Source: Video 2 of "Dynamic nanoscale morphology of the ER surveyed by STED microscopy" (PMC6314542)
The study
The authors use live-cell super-resolution microscopy, mainly STED (about 50 nm resolution), to survey the shape of ER membranes in cultured mammalian cells, and test how ER-shaping proteins and microtubules affect it.

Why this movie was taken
It is a comparison with the STED movies. A region described as an ER sheet was filmed by another fast method, instant structured illumination microscopy (iSIM; VT-iSIM), at room temperature. It goes with Fig. S1 I. The text provided does not name the cell line (the study uses COS-7 and U2OS cells) or the ER marker for this movie; no perturbation is mentioned. It is a single grayscale panel, in which brighter should mean more ER label. Frame acquisition time is given as 15 ms; the printed clock runs from 0.000 to 11.970 s. About half of the 800 stored frames appear to be repeats, so the true interval between distinct frames is unsure (possibly 30 ms). Scale bar 2 µm. The green line at the right edge is not explained.

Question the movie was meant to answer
What can iSIM show of the structure of an ER sheet, and of any changes in it, over about 12 s?

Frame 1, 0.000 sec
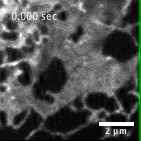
The endoplasmic reticulum is one continuous membrane enclosing one lumen, shaped into flat sheets and narrow tubules. In other work, reticulons and REEPs stabilise the curved membrane of tubules and sheet edges, CLIMP63 promotes sheets and helps set their lumenal spacing, and atlastins fuse tubules into three-way junctions; microtubules and their motors pull and position the network. Some apparent sheets have also proved to be finely perforated or made of densely packed tubules, so this movie asks whether a "sheet" is solid and how fast its membrane rearranges.

Here the ER forms a broad sheet several micrometres wide, with fairly even label, that gives way at its margin to thin tubules joined at junctions around open cytoplasm. Gaps from about half a micrometre to two micrometres interrupt it; they are ER-free and may hold cytosol or unlabelled organelles, the large rounded one perhaps a vacuole or lipid droplet. A short tongue of ER projects into another large gap. On one flank, brighter, convoluted membrane surrounds smaller gaps, probably a thicker or overlapping part of the network. The sheet's faint mottling could be tiny perforations blurred below iSIM resolution, uneven label or short-exposure noise; one frame cannot separate these, or show any motion.

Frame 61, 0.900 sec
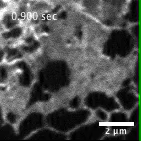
The ER sheet is reshaping its openings in less than a second while the sheet itself persists, so its membrane edges behave as fluid, mobile boundaries. The large central opening broadens and grows a pointed tail into the neighbouring sheet as its ER tongue shortens. The elongated opening nearby shrinks, leaving a slit and a small separate hole, so the sheet appears to have partly filled it. At the lower margin, ER narrows a tubule-bounded gap, and the sheet edge moves outward beside it.

The large rounded opening also shrinks and becomes indented by about 0.6 s, which argues against my suggestion of a lipid droplet or rigid vacuole; a cytosolic opening is more likely. Along the sheet's upper border, a bright strand becomes longer and more continuous, either a tubule or a thickened edge coming into focus.

Edge shifts of a few tenths of a micrometre could come from thermal fluctuation, membrane tension, lipid flow or motor pulling; the movie cannot separate these. Part of the fine mottling carries over from frame to frame for about 0.3 s, so short-exposure noise is not its only source. Blurred perforations, dense tubules or uneven label could each make it.

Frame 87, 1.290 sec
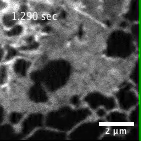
The sheet's edge is now sending a process across the large central opening while rounding off its corners. The short tongue seen earlier regrows after about 1.1 s into a thin strand that partly separates a lower lobe from the main opening, but a fully dark passage remains at its tip, so it has not joined the far side. If it joins, fusion, probably by atlastin, would turn one opening into two. Motor pulling or a fluctuation of the sheet edge could each drive this extension.

Sheet membrane meanwhile fills the pointed tail, leaving the lower lobe blunt, and advances into the lower end of the neighbouring elongated opening, which becomes compact. The narrow ER bridge between these openings persists but shifts as the central opening spreads toward it. Rounding would fit edge tension smoothing sharp corners, though the movie does not measure tension.

Elsewhere, the small separate hole beside the slit is no longer visible, replaced by label, while the slit remains. The large rounded opening loses its indentation and narrows. Sheet is thus gained and lost locally, with little obvious net change.

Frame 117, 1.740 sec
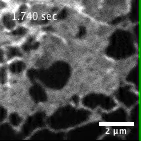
The sheet edge continues to divide the central opening while advancing into it from the opposite side. The thin process has lengthened and persisted, leaving at most a narrow, dark passage between the main opening and the lower lobe, so fusion remains unproven. Sheet membrane bulges inward from the upper rim, giving the main opening a heart-like outline. A dimmer patch behind this bulge expands but stays continuous with the sheet; it may be thinner, sparsely labelled or slightly out of focus, and is not an open hole.

A curved bright strand emerges across the sheet after about 1.5 s and lengthens. It could be a tubule growing above or below the sheet, or a fold in it; microtubule-based pulling is possible, but microtubules are not visible here.

The slit opens into a compact hole and the large rounded opening broadens at its base. At the margin, the tiny tubule-bounded gap is no longer distinct by the end, probably through junction sliding, closure or merging.

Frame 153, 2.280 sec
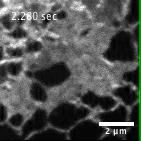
The sheet has now separated the lower lobe from the central opening, and the surviving band suggests that one hole has become two. The process reaches the far side near 1.9 s, when the weakest point of the band rises to nearly half the sheet's signal above background. It dims to just under a third near 2.1 s and partly recovers by 2.2 s, without ever falling back to the dark level of an open passage. A thin contact that weakens without parting, or a strand moving through focus, would fit; atlastin action remains a guess. A fainter bridge begins to cut off the main opening's side pocket, while its indented upper rim straightens as the opening shrinks.

The compact hole above narrows to a slit, showing again that small openings are short-lived. The large rounded opening becomes more triangular. At the margin, a small gap between the sheet edge and a tubule breaks up and largely fills. Below it, a long tubule bends into a clearer Y at a junction, consistent with tension balancing among three tubules.

The upper-border strand and the curved strand both fragment, by membrane movement or loss of focus.

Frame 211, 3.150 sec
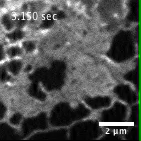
The sheet loses the partition it had just built, so the central opening and lower lobe become one hole again. The band thins and parts at its far end from about 2.4 s, and by 2.9 s only a short, free-ended process remains, still rooted in the sheet. My reading that one hole had stably become two was premature: the contact either never fused or was later severed, unless the strand left focus. Loss of attachment followed by tension-driven retraction is a plausible cause.

The central opening also expands into the dim patch above, restoring its heart-like outline, while sheet advances from the opposite side. A small hole becomes distinct beside it by 3.0 s, enclosed by a thin strand, perhaps a newly formed tubule-like edge. Elsewhere in the sheet, a hole a few tenths of a micrometre wide opens and fades within about 0.7 s, and the former slit briefly widens, then nearly closes. These resolvable openings show the sheet is transiently perforated, though the finer mottling remains ambiguous.

At the margin, the sheet pushes a rounded bud into a tubule-bounded gap.

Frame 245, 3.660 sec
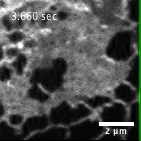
The free-ended process in the central opening keeps reaching out instead of retracting into the sheet. It swings and lengthens toward the far rim, straightening into a thin strand by 3.5 s, but a dark passage remains at its tip, so there is no evidence of renewed fusion. This weakens tension-driven collapse as a full account of the earlier parting; pulling at the tip or a bending fluctuation could each produce the swing.

The small hole beside this opening fades after about 3.3 s and is almost filled by the end, as its neighbour in the convoluted region elongates toward a bright strand. The former slit also largely fills. A gap next to a brightening junction turns grey without vanishing, so membrane may be passing above or below it, or it may be partly closing.

At the margin, the sheet's rounded bud flattens into a short point within about 0.3 s. On the opposite flank, sheet recedes, leaving a narrow, tubule-like strand between the large rounded opening and an expanding marginal gap: a local sheet-to-tubule change.

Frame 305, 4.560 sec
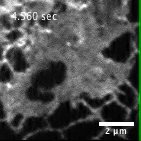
The ER is merging two gaps in its convoluted flank by losing the membrane bridge between them. The bridge fades and opens by about 3.96 s; its remaining stub retracts over the next 0.45 s, leaving one smooth oval gap edged by a thin strand. Severing followed by edge tension drawing in the stub would fit, though thinning or loss of focus could explain the first fading. The grey gap beside the bright junction mostly fills instead, so gaps merge and close within a micrometre of each other.

In the central opening, the free-ended process swings, then shortens to a faint, blunt tongue without visibly rejoining the far rim. This restores retraction as a plausible end to the failed partition. The lower lobe extends beneath it, while the upper rim smooths.

The large rounded opening draws out a corner into the sheet. At the margin, a broad junctional patch narrows into a crisp tubule junction, another local sheet-to-tubule change, as a short process enters a neighbouring gap.

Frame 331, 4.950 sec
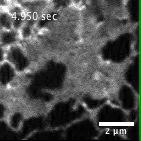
The sheet is opening a new hole in its convoluted flank while smoothing older ones. There, a faint grey cleft deepens after about 4.8 s into a small dark gap as the surrounding bright membrane gathers into thicker strands, which fits membrane being drawn aside rather than lost. The neighbouring gap shifts and briefly greys without closing.

In the central opening, the blunt tongue sharpens into a thin process again by 4.95 s, and sheet advances into the lower lobe from below. My account of retraction as the "end" of the failed partition was therefore too final: this edge repeatedly extends and withdraws, still without visibly rejoining.

The large opening's narrow corner broadens into a rounded lobe, consistent with edge tension. At the margin, the short process is absorbed as sheet fills one side of its gap, leaving a smooth oval. A faint strand also reappears across the upper sheet, perhaps a tubule or fold returning to focus.

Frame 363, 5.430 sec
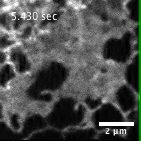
The ER is sliding its tubule junctions along the margin and bending its free edge inside the central opening. There, the process lengthens into a thin strand by about 5.34 s, then curls into a hook by 5.43 s, still without visibly rejoining the far rim. Such bending suits a flexible, narrow tubule-like extension; a straight pull from its tip would not readily explain the curl, though fluctuation or flow in the cytosol could.

Below the sheet, the long tubule's junction rearranges: a tiny gap opens beside it near 5.19 s and flattens to a slit. This fits a junction unzipping into a small loop, but overlapping tubules could look similar. Nearby, another junction slides as sheet narrows the adjacent gap and fills a faint pocket.

The large opening's rounded lobe narrows into a horn again as sheet advances, so its rounding was temporary. A hole about 0.3 µm wide appears in the sheet below it, while the new gap in the convoluted flank greys, probably refilling.

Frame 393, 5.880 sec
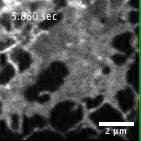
The sheet is partitioning the large rounded opening while perforating itself just below. A blunt bulge enters that opening by about 5.58 s, sharpens, and by 5.88 s is a thin bridge reaching almost to the far rim, cutting off a small lower hole. Fusion with that rim is plausible but unproven; the failed partition next door urges caution. Meanwhile the 0.3 µm hole, faint at first, grows darker and rounder from about 5.64 s, so membrane has probably been drawn aside, a true perforation rather than noise.

In the convoluted flank, kinked strands straighten, neighbouring gaps round out and a continuous strand assembles along the sheet's edge by 5.88 s. Rising tension would fit, as would pulling along microtubules. An elongated opening also deepens at the sheet's upper border.

The central process flattens by 5.58 s, then re-curls around a small pocket without visibly closing it, further evidence of flexibility. At the margin, the gap beneath becomes nearly circular as its surrounding tubules and sheet edge shift.

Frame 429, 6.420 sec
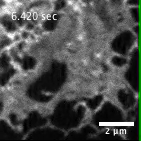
The sheet's convoluted flank is subdividing into a finer lattice of membrane and small holes. A strand pushes in from the rim of the oval gap from about 5.97 s, so that by 6.42 s a rounder hole remains beside a greyer remnant; whether the strand fused across is unclear. Above it, the strand I described as continuous along the sheet's edge breaks up into a mesh with holes about 0.2-0.3 µm wide. Fusion of closely packed tubules or local perforation of sheet could each produce this mesh.

Within the sheet, the perforation persists to about 6.15 s, then greys and loses its round outline, consistent with membrane refilling it. The bridge across the large rounded opening now appears to span it and survives, strengthening the case for fusion there.

The central process uncurls, then shortens. At the margin, two small gaps merge, while a tubule extends into the circular gap and curls by 6.24 s. A dark cleft opens between this hook and the sheet, suggesting that its attachment was lost.

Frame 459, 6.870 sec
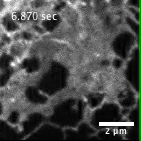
The sheet is again partitioning its central opening, this time by advancing from both sides. The process lengthens by 6.57 s, the opposite sheet edge bulges toward it by 6.72 s, and by 6.87 s a thin strand almost cuts off the lower lobe. A narrow passage may remain, so fusion is unproven.

In the convoluted flank, the fine mesh was short-lived: several small holes grey and fill, and a bright strand reassembles beside the sheet by 6.78 s. The oval gap's grey remnant also fills as its round neighbour broadens, favouring local refilling over stable subdivision.

Across the sheet, a thin strand lengthens to about 1.5 µm by 6.87 s as its end nearer the flank advances at roughly 5 µm/s. That is about the top speed reported for motile ER tubules (PMC8472773), so pulling cannot be excluded, but the strand borders a dimmer patch of sheet and could equally be a fold or an overlapping edge entering focus.

The bridge across the large rounded opening persists as the hole below shrinks, further support for fusion. At the margin, the hook fades to a faint patch, by retraction or defocus, and an arched tubule straightens into an angular junction, consistent with tension.

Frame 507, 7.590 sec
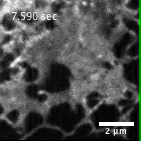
The sheet briefly closes off the lower lobe of its central opening, by advancing to meet the process rather than by the process reaching the far rim. From about 7.26 to 7.53 s dim membrane spans from the opposite sheet edge to the process tip, up to half the sheet's signal above background; it thins again by 7.59 s. The process curls down by 7.47-7.59 s, pinching the lobe into two rounded pockets. This is a second short-lived closure, so contact alone seems not to be enough for lasting fusion, though membrane at another depth could also look joined.

The thin strand across the sheet slides back toward the convoluted flank by about 7.05 s and merges with bright membrane at the sheet's edge. A nearby bright patch condenses into a straight rod about 0.7 µm long, probably membrane drawn into a tubule or a sheet edge seen in profile.

The small hole below the bridged opening nearly fills, while the perforation beside it, which had greyed without fully closing, darkens again. Along the far border of the large opening, a curved tubule separates off an outer gap from about 7.38 s, dividing that opening again. At the margin, an angular tubule junction relaxes into a smooth arch as its side branch fades, and the faint hook gives way to a blunt sheet projection.

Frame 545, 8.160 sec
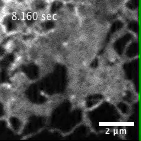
The sheet is splitting along a line: a narrow cleft runs inward from its upper border, leaving a tubule-like strand beside the large rounded opening. Faint dark patches at 7.68-7.86 s connect into a continuous slit by 7.98 s, which straightens by 8.07 s to nearly 3 µm. Its tip advances at roughly 4 µm/s, near the top of the range reported for motile ER tubules (up to 5 µm/s, PMC8472773). Closely apposed tubules or perforations unzipping into one gap, or rapid parting under tension, would fit; pulling by motors, or an unlabelled structure pushing through, is also possible. In other cells new actin structures open fenestrations in ER sheets (PMC8472773), but actin is not visible here. By 8.16 s membrane narrows or bridges the slit near its tip, almost isolating a hole about 0.3 µm wide.

The perforation nearby greys as the cleft arrives, perhaps because membrane is displaced into it.

In the central opening, the passage to the lower lobe is dark again by about 7.7 s, the curled process withdraws to a short free end and the two pockets rejoin, so the brief closure did not last. Sheet between this opening and the oval gap thins to a strand, while the bright rod becomes patchy, so it was not a stable tubule.

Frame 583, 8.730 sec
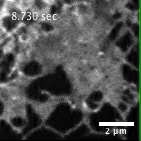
The sheet heals its cleft almost as fast as it split. The hole at the tip is cut off by 8.25 s and fills to a faint line by 8.34 s, leaving a straight slit of about 1.5 µm near the upper border. The recurring perforation beside it darkens as the tip hole closes, then fills by about 8.64 s. Membrane flowing back from both sides could reseal such a tear, which suggests the cleft was a reversible parting and not a permanent cut. A bright spot remains near the site, possibly membrane gathered there or a small fold.

At the lower margin, sheet withdraws from a flattened gap that rounds up, while a thin strand within it becomes clear and appears to divide it in two; fusion is unproven.

The central process hooks around a pocket again. Sheet beneath it thins to a narrow band as the opening spreads sideways, and a neighbouring sheet corner tapers into a tubule junction. Tubules there, and around the large opening, straighten into angular junctions, consistent with rising tension.

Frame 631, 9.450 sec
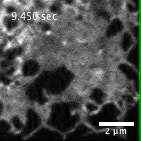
The sheet finishes healing its cleft by rounding what remains. The 1.5 µm slit shortens and broadens from about 8.97 s into a smooth oval roughly 1 µm long, while sheet fills its inner end. The strand on its outer side shifts and widens, squeezing the large opening beyond it from a diamond to a narrow ellipse. Edge tension would favour this rounding; nearby tubule pulling could contribute.

In the central opening, the hook uncurls into a straight process by 9.21 s, then shortens. Sheet advances into the lower corner, thickening the narrow band beneath, so that thinning was reversible.

At the margin, the strand dividing the smaller gap persists and thickens by 9.45 s, although the lower hole greys temporarily. This supports a stable connection, unlike the failed central partition. Neighbouring fine holes largely fill.

In the convoluted flank, a cleft widens beneath bright membrane, which realigns into a diagonal band. This suggests membrane displacement, though focus changes may contribute.

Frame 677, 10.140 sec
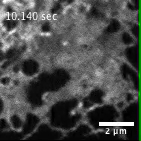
The sheet is filling its central opening from both sides and smoothing what remains. By about 9.8 s the ragged cavity is a narrower, slanting trough, and the advancing sheet has largely absorbed the free process, leaving a blunt lip that starts to hook again by 10.14 s. The opening loses only about a tenth of its area, by sheet growth rather than fusion at the process tip. Edge tension could smooth the rim, but the advance also needs membrane from elsewhere.

Inside the sheet, near the margin, a small pit opens at about 9.7 s and stays to 10.14 s, with about half the sheet's signal. It is 0.2-0.3 µm wide, so it may be a perforation only partly resolved by iSIM, or a locally thin or label-poor spot; it lasts too long to be noise.

The healed cleft's oval remnant keeps shrinking, to roughly 0.8 µm, as its inner end greys. At the margin, the strand dividing the smaller gap fades by 10.14 s, so I called it stable too soon. A blunt projection nearby becomes a beaded process, perhaps a tubule with local swellings. Below it, a junction loses its side branch and rounds into an arc, as expected if a pull is released.

In the convoluted flank, a bright spot elongates into a 0.5-0.6 µm bar along a hole, probably an edge or tubule turning into focus.

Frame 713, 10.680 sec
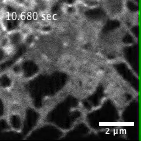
The sheet's convoluted flank is clearing a channel while its membrane gathers alongside. The grey cleft there sharpens between about 10.4 and 10.6 s into a continuous dark gap at least 1.8 µm long, as nearby membrane condenses into a compact bright patch and small holes open around it. Local displacement of membrane would fit better than loss, though a focus change could contribute. The bar beside the adjacent hole tilts and dims as that hole flattens, so it was another temporary edge.

Across the sheet, a bright strand appears from about 10.44 s and reaches 1.8 µm by 10.65 s, along the border of a patch about a third dimmer than the rest. It could be the edge of a second, overlapping layer, a fold, or a tubule above or below the sheet. The small pit near the margin persists.

In the central opening, the hooked lip flattens into the rim by about 10.4 s and the lower lobe narrows to a slot. The marginal gap beneath draws out a corner, leaving a straight, strap-like band of sheet between them. Straightened rims and pointed gaps around several junctions suggest renewed tension. The beaded process becomes a continuous strand by 10.59 s, then shortens.

The cleft's remnant no longer shrinks steadily: it becomes a wedge beside the dim patch. Nearby, another opening clears at the upper border.

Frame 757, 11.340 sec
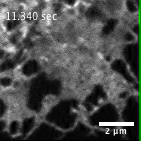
The sheet's convoluted flank is refilling the channel it had just cleared, so that was another temporary parting. The channel reaches farther into the sheet by about 10.9 s, then greyer membrane interrupts it, leaving a rounded gap and dim patches. The small hole beside the persistent oval gap fills, and a bright strand takes its place.

The strand across the sheet lengthens from under 2 µm to about 3.2 µm by 10.80 s, breaks up by 10.92 s and leaves a short rod at one end by 11.1 s. Its end advances at roughly 9 µm/s, above the 5 µm/s reported for the fastest ER tubules (PMC8472773), and it still follows the border of the dimmer patch. A fold, an overlapping sheet edge, or a tubule above or below the sheet passing through focus is therefore likelier than growth.

In the central opening, the flattened lip regrows as a rounded bulge from 11.0 s, while sheet advances from the opposite side and the narrow lower lobe reopens. The strap beneath bends and the pointed marginal gap rounds, suggesting that the straightening pull relaxed. The small pit near the margin becomes fainter without clearly closing. The wedge near the upper border also becomes a compact oval as the dim patch beside it brightens.

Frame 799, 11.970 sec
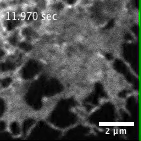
The sheet ends the movie still remodelling, by smoothing its central opening and not dividing it. The rounded bulge flattens into a ledge by about 11.55 s and shrinks to a blunt nub as the angular opening becomes kidney-shaped by 11.76 s. Edge tension would favour this, and no lasting partition has formed here over 12 s.

In the convoluted flank, the channel's remains become separate small holes while the cleft beside the persistent oval gap greys, consistent with membrane refilling it. The large rounded opening, once about 2.4 µm², is down to a remnant of about 0.1 µm² bounded by tubules. The slot-shaped gap below it is a separate marginal gap and keeps its area, as a small hole clears beside its end. The healed cleft's remnant shrinks to a small wedge.

At the margin, an arched tubule pulls into a Y with a side branch, and strands at the lower sheet edge form a small mesh, by fusion or overlap.

Thus this sheet persists while its edges and resolvable holes change within fractions of a second. The finer mottling is partly real, because some of it lasts for several frames, but iSIM cannot tell blurred perforations from dense tubules or uneven label, so it cannot establish whether the rest is solid.

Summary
The ER is one continuous membrane system whose sheets, tubules and junctions can interconvert. Here a broad sheet several micrometres wide persists for 12 s while its edges and openings change within fractions of a second. A process from one rim repeatedly extends into the central opening. It divides the opening near 1.9-2.4 s and comes free by about 2.7 s. The lower lobe is closed off again at about 7.26-7.53 s, when sheet advances to meet the process, and reopens by 7.7 s; the process ends as a blunt nub. A bridge across the large rounded opening forms near 5.9 s and lasts longer; that opening is split again by a tubule and shrinks from 2.4 to about 0.1 µm². A cleft nearly 3 µm long parts the sheet at 7.68-8.07 s; its inner part refills by 8.34 s and the remnant shrinks to a wedge. The margin shifts between sheet and tubules as junctions slide. Edge tension, membrane flow, motor pulling and actin are plausible drivers. Fusion, probably by atlastin, could make lasting connections, but none of these was measured.

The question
The movie answers this partly. It clearly shows that the sheet's outline and resolvable openings are dynamic: the frames at 0.000, 3.150, 5.880, 8.730 and 11.970 s show the same sheet with different holes and edges. A hole about 0.3 µm wide is nearly as dark as open cytosol at 5.880 s and gone by 8.730 s, so the sheet is at times perforated, and a fainter pit lasts from about 9.7 s to nearly the end. Finer mottling is present throughout. Part of it carries over for 0.3 s or more, so it is not only short-exposure noise, but blurred nanoholes, dense tubules and uneven label would still look alike. Sheets in two of the study's STED movies are dotted with holes roughly 0.1 µm wide, a size that iSIM would blur. iSIM therefore cannot show whether the even-looking regions are solid. Single-plane imaging also leaves some bridges, fusions and sudden strands uncertain. Rates rest on the printed clock, which advances 30 ms between distinct images.

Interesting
1. The process keeps regrowing from about the same part of the central rim, and the opening is closed off twice for well under a second, yet no partition lasts. That site may be anchored to a microtubule, or contact may occur without fusion. Recurrence is fairly certain; the cause is not. Imaging microtubules and atlastin together, then depolymerising microtubules or depleting atlastin, would test this.

2. The cleft's tip advances at roughly 4 µm/s, then the sheet largely reseals. Closely spaced perforations or tubules may part and rejoin, motors may pull (ER tubules reach 5 µm/s, PMC8472773), or an organelle or actin structure may push through. The parting is clear, its cause less so. Fast volumetric STED with lumenal, membrane, actin and organelle markers would distinguish these.

3. One perforation opens, half fills and darkens again between about 5.4 and 8.6 s while drifting a few tenths of a micrometre, so it may be a single long-lived hole that changes width. Curvature proteins might hold it: in other work reticulon 4 lies at the edges of small sheet holes (PMC8472773). I am moderately sure of the continuity. Tracking holes against labelled reticulon and against randomised positions, then repeating after reticulon depletion, would test it.

